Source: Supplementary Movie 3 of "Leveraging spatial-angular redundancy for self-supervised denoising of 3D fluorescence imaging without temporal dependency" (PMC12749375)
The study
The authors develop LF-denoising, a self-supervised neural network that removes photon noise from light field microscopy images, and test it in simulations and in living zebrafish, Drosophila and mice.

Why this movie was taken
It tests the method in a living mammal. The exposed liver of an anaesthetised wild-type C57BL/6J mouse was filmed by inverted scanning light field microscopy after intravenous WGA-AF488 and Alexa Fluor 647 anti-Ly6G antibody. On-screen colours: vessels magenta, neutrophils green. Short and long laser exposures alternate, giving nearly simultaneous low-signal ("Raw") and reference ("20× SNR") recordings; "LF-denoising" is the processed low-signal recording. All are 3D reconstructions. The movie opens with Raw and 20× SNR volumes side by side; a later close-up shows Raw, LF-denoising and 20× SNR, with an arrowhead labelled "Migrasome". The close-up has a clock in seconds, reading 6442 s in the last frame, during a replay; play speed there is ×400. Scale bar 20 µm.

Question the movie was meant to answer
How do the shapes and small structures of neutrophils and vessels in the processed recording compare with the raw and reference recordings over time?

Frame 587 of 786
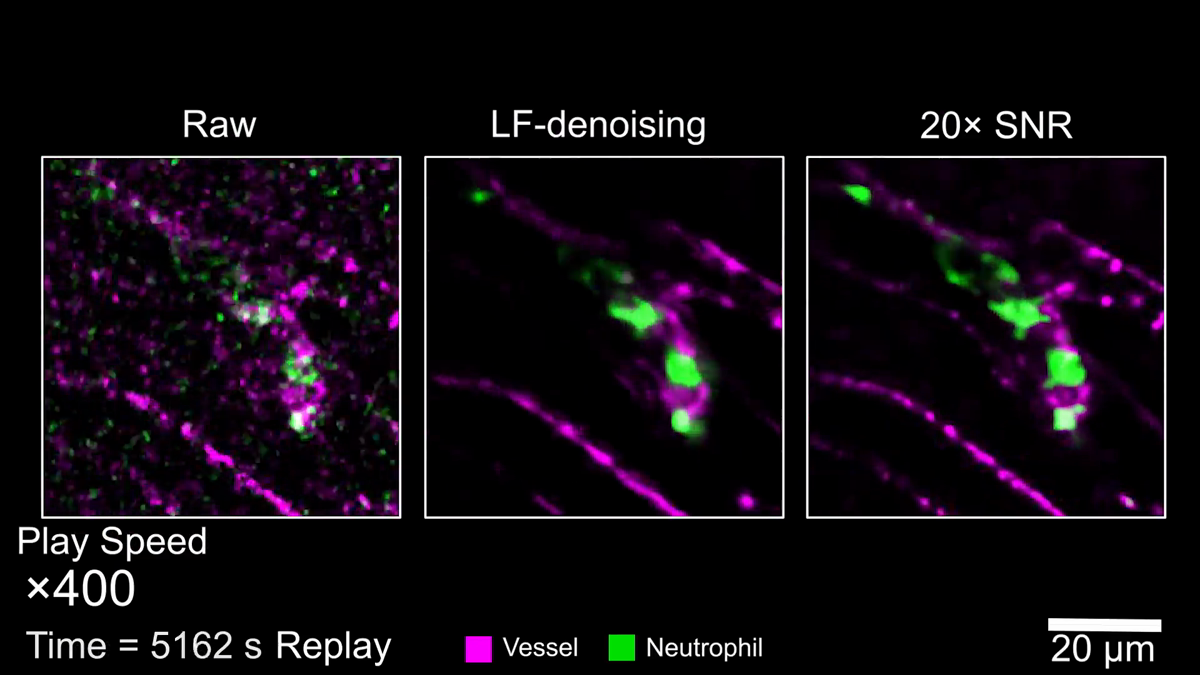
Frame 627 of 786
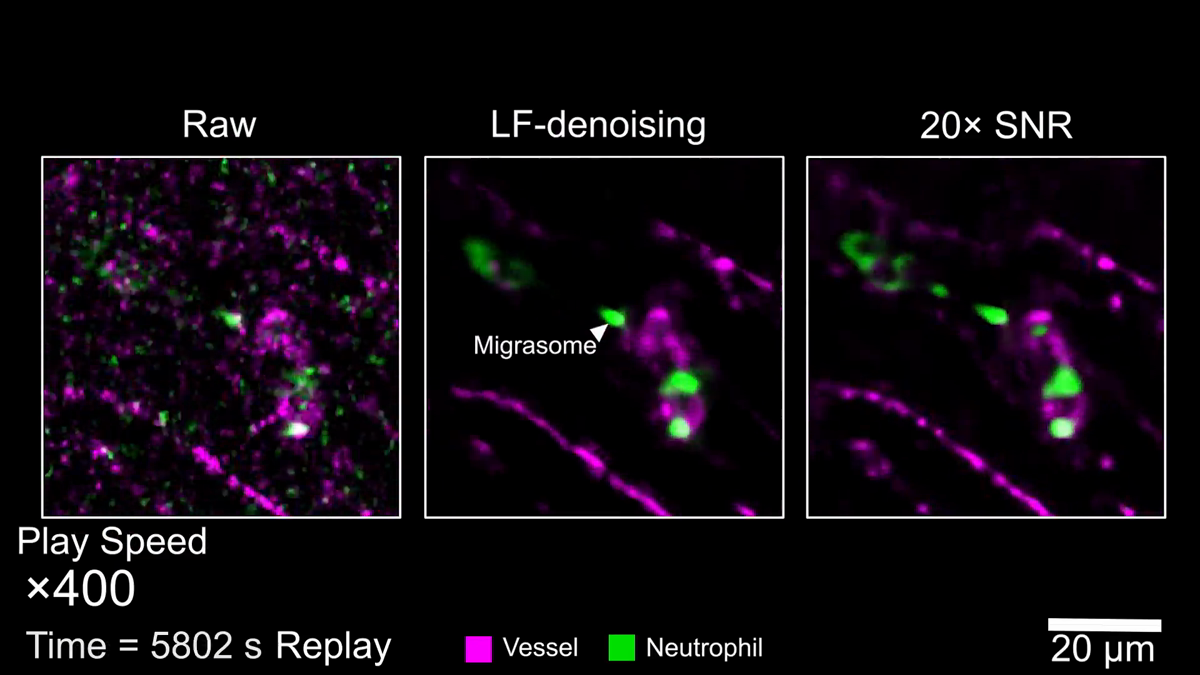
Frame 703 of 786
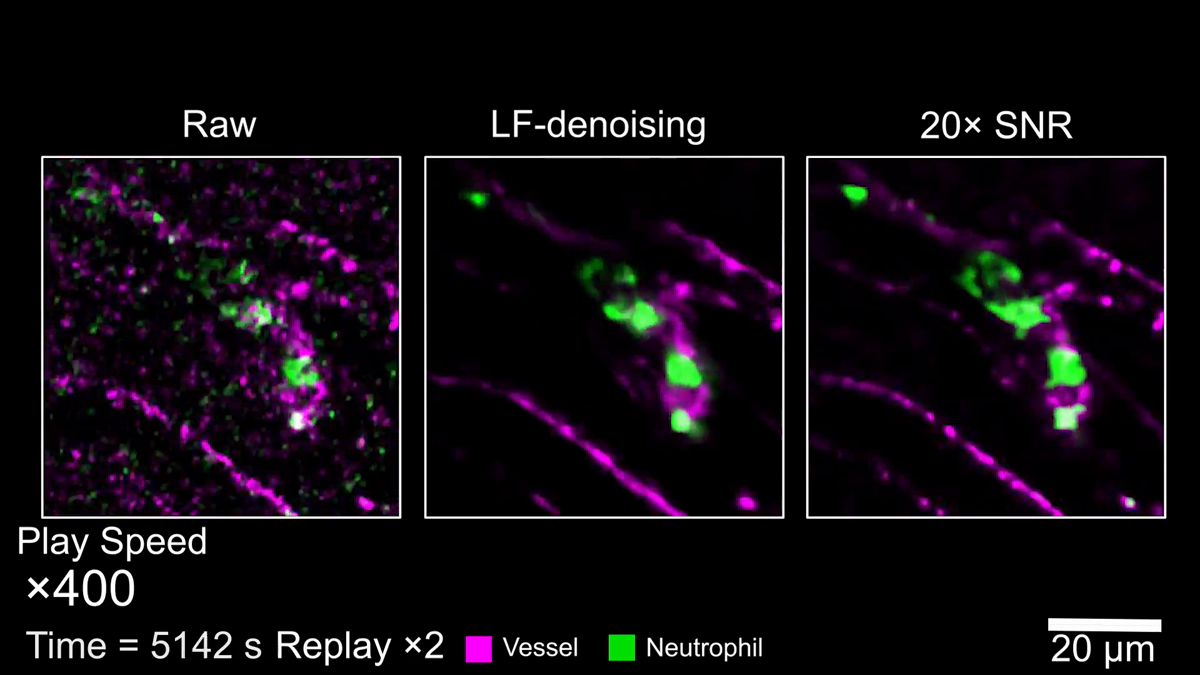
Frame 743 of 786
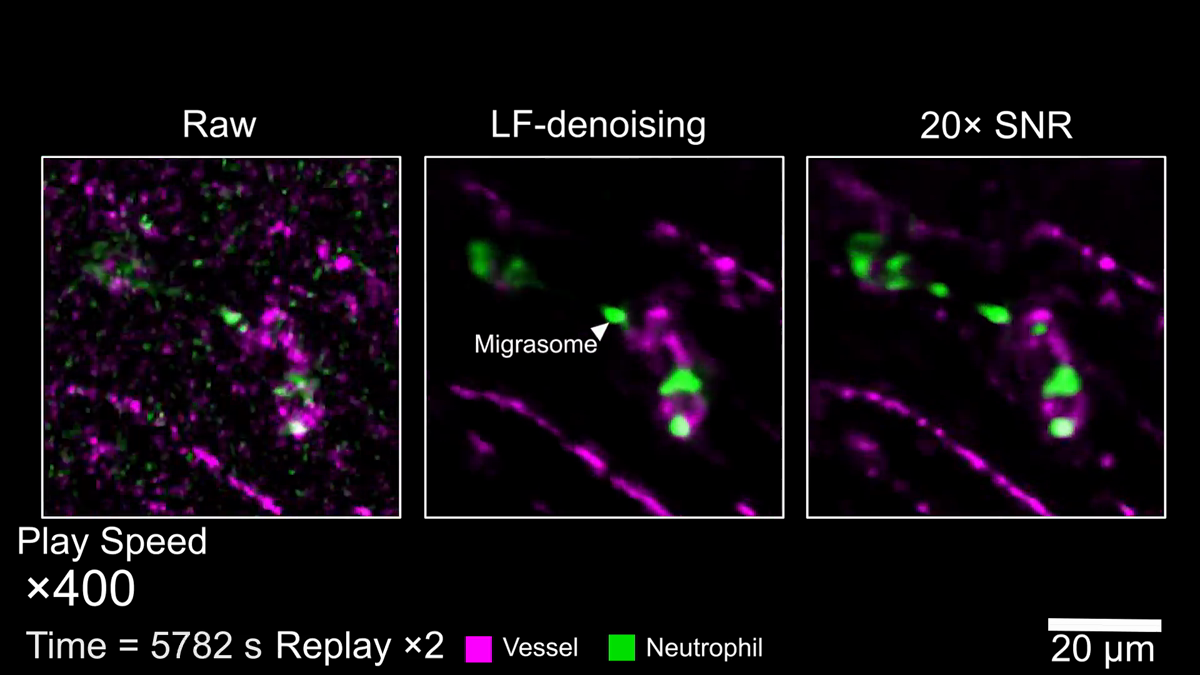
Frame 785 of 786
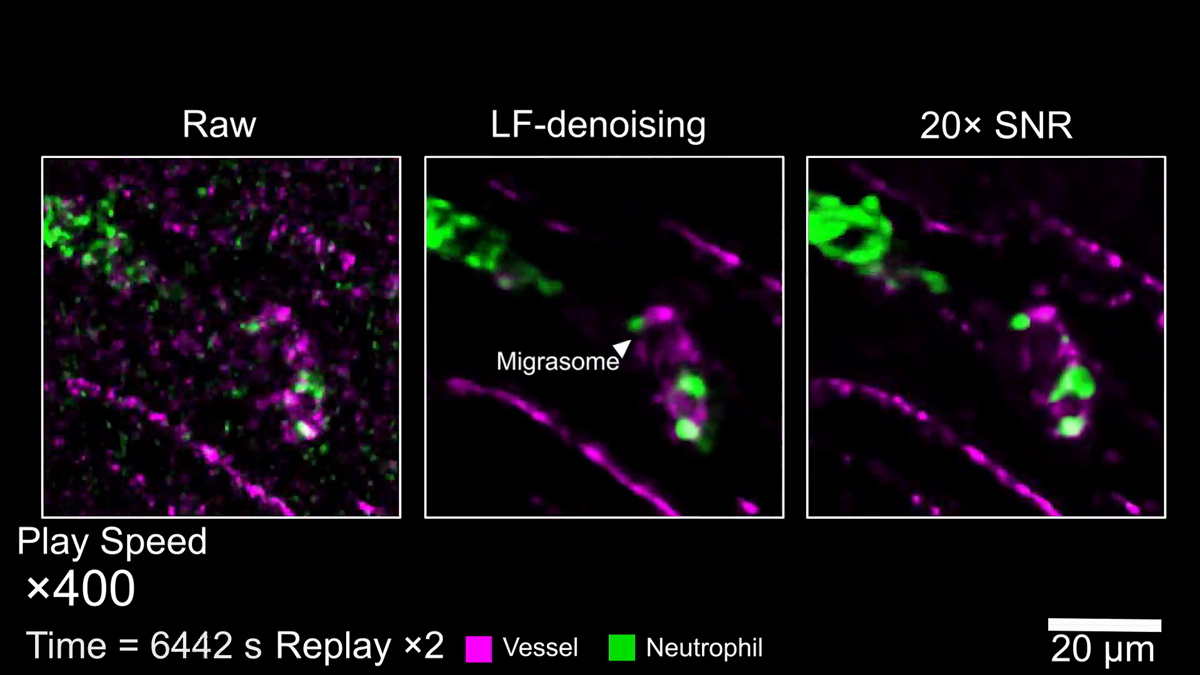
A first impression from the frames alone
The remnant is carried out after the neutrophil, aligns with it, then rounds up and recoils as the cell draws back. Seen: after a gap opens at about 5302 s, the remnant shifts 3-4 µm toward the departing cell and becomes a rod aimed at it (about 5620-5782 s). It rounds up by about 5962 s and returns 3-4 µm toward the clump between 6062 and 6182 s, in the same two minutes in which the neutrophil draws in. The outward shift comes mainly before the tissue drift, and the return holds relative to the clump's lumps. Known: migrating cells leave retraction fibres, and migrasomes can sit on them. Inference: an unresolved elastic fibre still couples the remnant to the cell across several micrometres, stretching and then slackening or breaking. If so, the remnant would report tension in a living vessel. Rounding comes before the recoil, so one snapping event does not explain everything.

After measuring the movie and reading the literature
Shed neutrophil fragment shifts outward, then slides back
In one event in one mouse liver, a small piece shed by a crawling neutrophil moved about 2.5 micrometres after the cell, stayed out for about seven minutes, and then slid about 4 micrometres back toward its starting side, but what moved it was not tested.

This is one remnant, behind one neutrophil, in one mouse; the replays repeat the same recording. The tests that would settle its cause (3D tracks, cutting the gap, a flow tracer, a macrophage marker) cannot be run on this file.

A neutrophil crawling through a liver vessel leaves a bright Ly6G-positive piece beside a WGA-rich clump containing two Ly6G-positive lumps. The first reader saw the piece follow the cell, align, round up and recoil.

The displacement is real in the high-signal reference. Between 5334 and 5654 s the piece moves 2.3 µm toward the cell beyond tissue motion (tissue scatter 0.39 µm), and its leading edge advances 2.5 µm, so loss of its rear part is not the whole story. It then stays out for about 400 s. Between 6070 and 6198 s it returns 3.9 µm beyond tissue motion (scatter 0.34 µm). The denoised series follows the same course relative to the lower lump.

Several measurements pull the other way. The denoised panel's tissue-corrected outward shift is only 0.96 µm. One tissue patch in the return interval reaches 3.5 µm. The piece does not retrace its path, ending 1.6 µm lower relative to the lumps and 3.8 µm lower by the affine fit. The return begins as focus recovers, and depth was not measured.

The shape account needs correcting. The piece is longest at the start, 7.4 µm, and shortens while moving outward. It rounds near 5910 s, as focus is lost and with saturated signal, and lengthens again during the return. Rounding cannot be read as loss of tension.

Early pulling by a retraction fibre is plausible: the rear tapers toward the piece, a bead lies between them, and a faint thread shows once. A lasting spring is not supported. Cell and remnant move together in 2 of 5 time windows; in one of the others the rear travels 13.3 µm and the piece 0.5 µm, and velocities correlate weakly (0.26, p = 0.09). The return takes about 130 s, with no visible thread. Retraction on the clump side, retrieval by a resident cell, sliding in flow, or unmeasured depth motion all remain possible.

The paper shows this event at 5260, 5360, 5620 and 7220 s, which skips the plateau and return, and the passages I read report no motion. Supplementary figure pages were searched as text only. The nearest paper opened shows retraction fibres breaking into beads behind neutrophils in the same tissue. What is left as new is one out-and-back movement of unknown cause. The zebrafish migrasome in Movie 2 shows no evident return.

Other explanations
1. Active retrieval by the WGA-rich cell or wall (25% for the return). For: about 130 s long, re-elongation during it, ends beside a bright WGA cap. Against: no macrophage marker, no process resolved.
2. Focus or tissue deformation (15% for the return, about 10% for the outward shift). For: the return begins as sharpness recovers from its minimum; one tissue patch reaches 3.5 µm; unexplained downward residual of 3-4 µm; depth not measured. Against: affine tissue motion predicts 0.4-0.9 µm in x against 4.4-4.6 µm for the remnant; the outward shift is in sharp focus.
3. Flow, or a loosely attached particle sliding (15% for the return). For: vessel lumen, path not retraced, no plasma tracer. Against: about 400 s of stability along the axis.
4. Shedding of the clump-side part. For: area falls from 550 to about 350 px during the shift. Against: leading edge advances 2.5 µm. Explains part of the centroid shift.
5. Elastic recoil of a cell-remnant fibre (15% for the return). For: the segmented cell rear draws in during the same interval. Against: no thread then, slow, and coupling absent in 3 of 5 windows.
6. Denoising artefact: rejected, since it is in the 20x SNR reference.

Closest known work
Nearest: PMC11994454 (opened): Ly6G neutrophils and WGA vessels in living mouse liver; retraction fibres break or are pulled out and beads remain. Same tissue, labels and process. Left as new: one remnant that moves out, stays and comes back; the passages read do not report this.
PMC9950420 (opened): small puncta and swellings can move along retraction fibres and membrane tubes; swellings survive tube rupture. Same kind of motion in culture and model tubes, not in vivo and not returning.
PMC4928115 (opened): neutrophil tethers bear load; tether-to-sling change takes under 100 ms. Different process and much faster.
PMC10431918 (opened): late uropod detachment with elongation; no remnant tracked in passages read.
PMC11251984 (opened): neutrophil migrasomes in mouse liver vessels, most isolated ones with retraction fibres; no mechanics in passages read.
All were read as passages around search words, not in full.

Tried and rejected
Tissue drift as the full cause: not supported by the affine fit in the reference, though depth is unmeasured. Replays as repeats: rejected. Denoising invention: rejected. Gap profile for a continuous fibre: intermittent signal, partly the bead and in places matched by the control; not used as proof. Velocity correlation: no significant coupling at zero lag; the largest value, 0.35-0.37, had the remnant leading by 96 s and was not tested for significance. Upper-left vessel patch failed (NCC 0.28), so tissue motion next to the cell is poorly sampled. LF affine fits are weakened by the moving label.

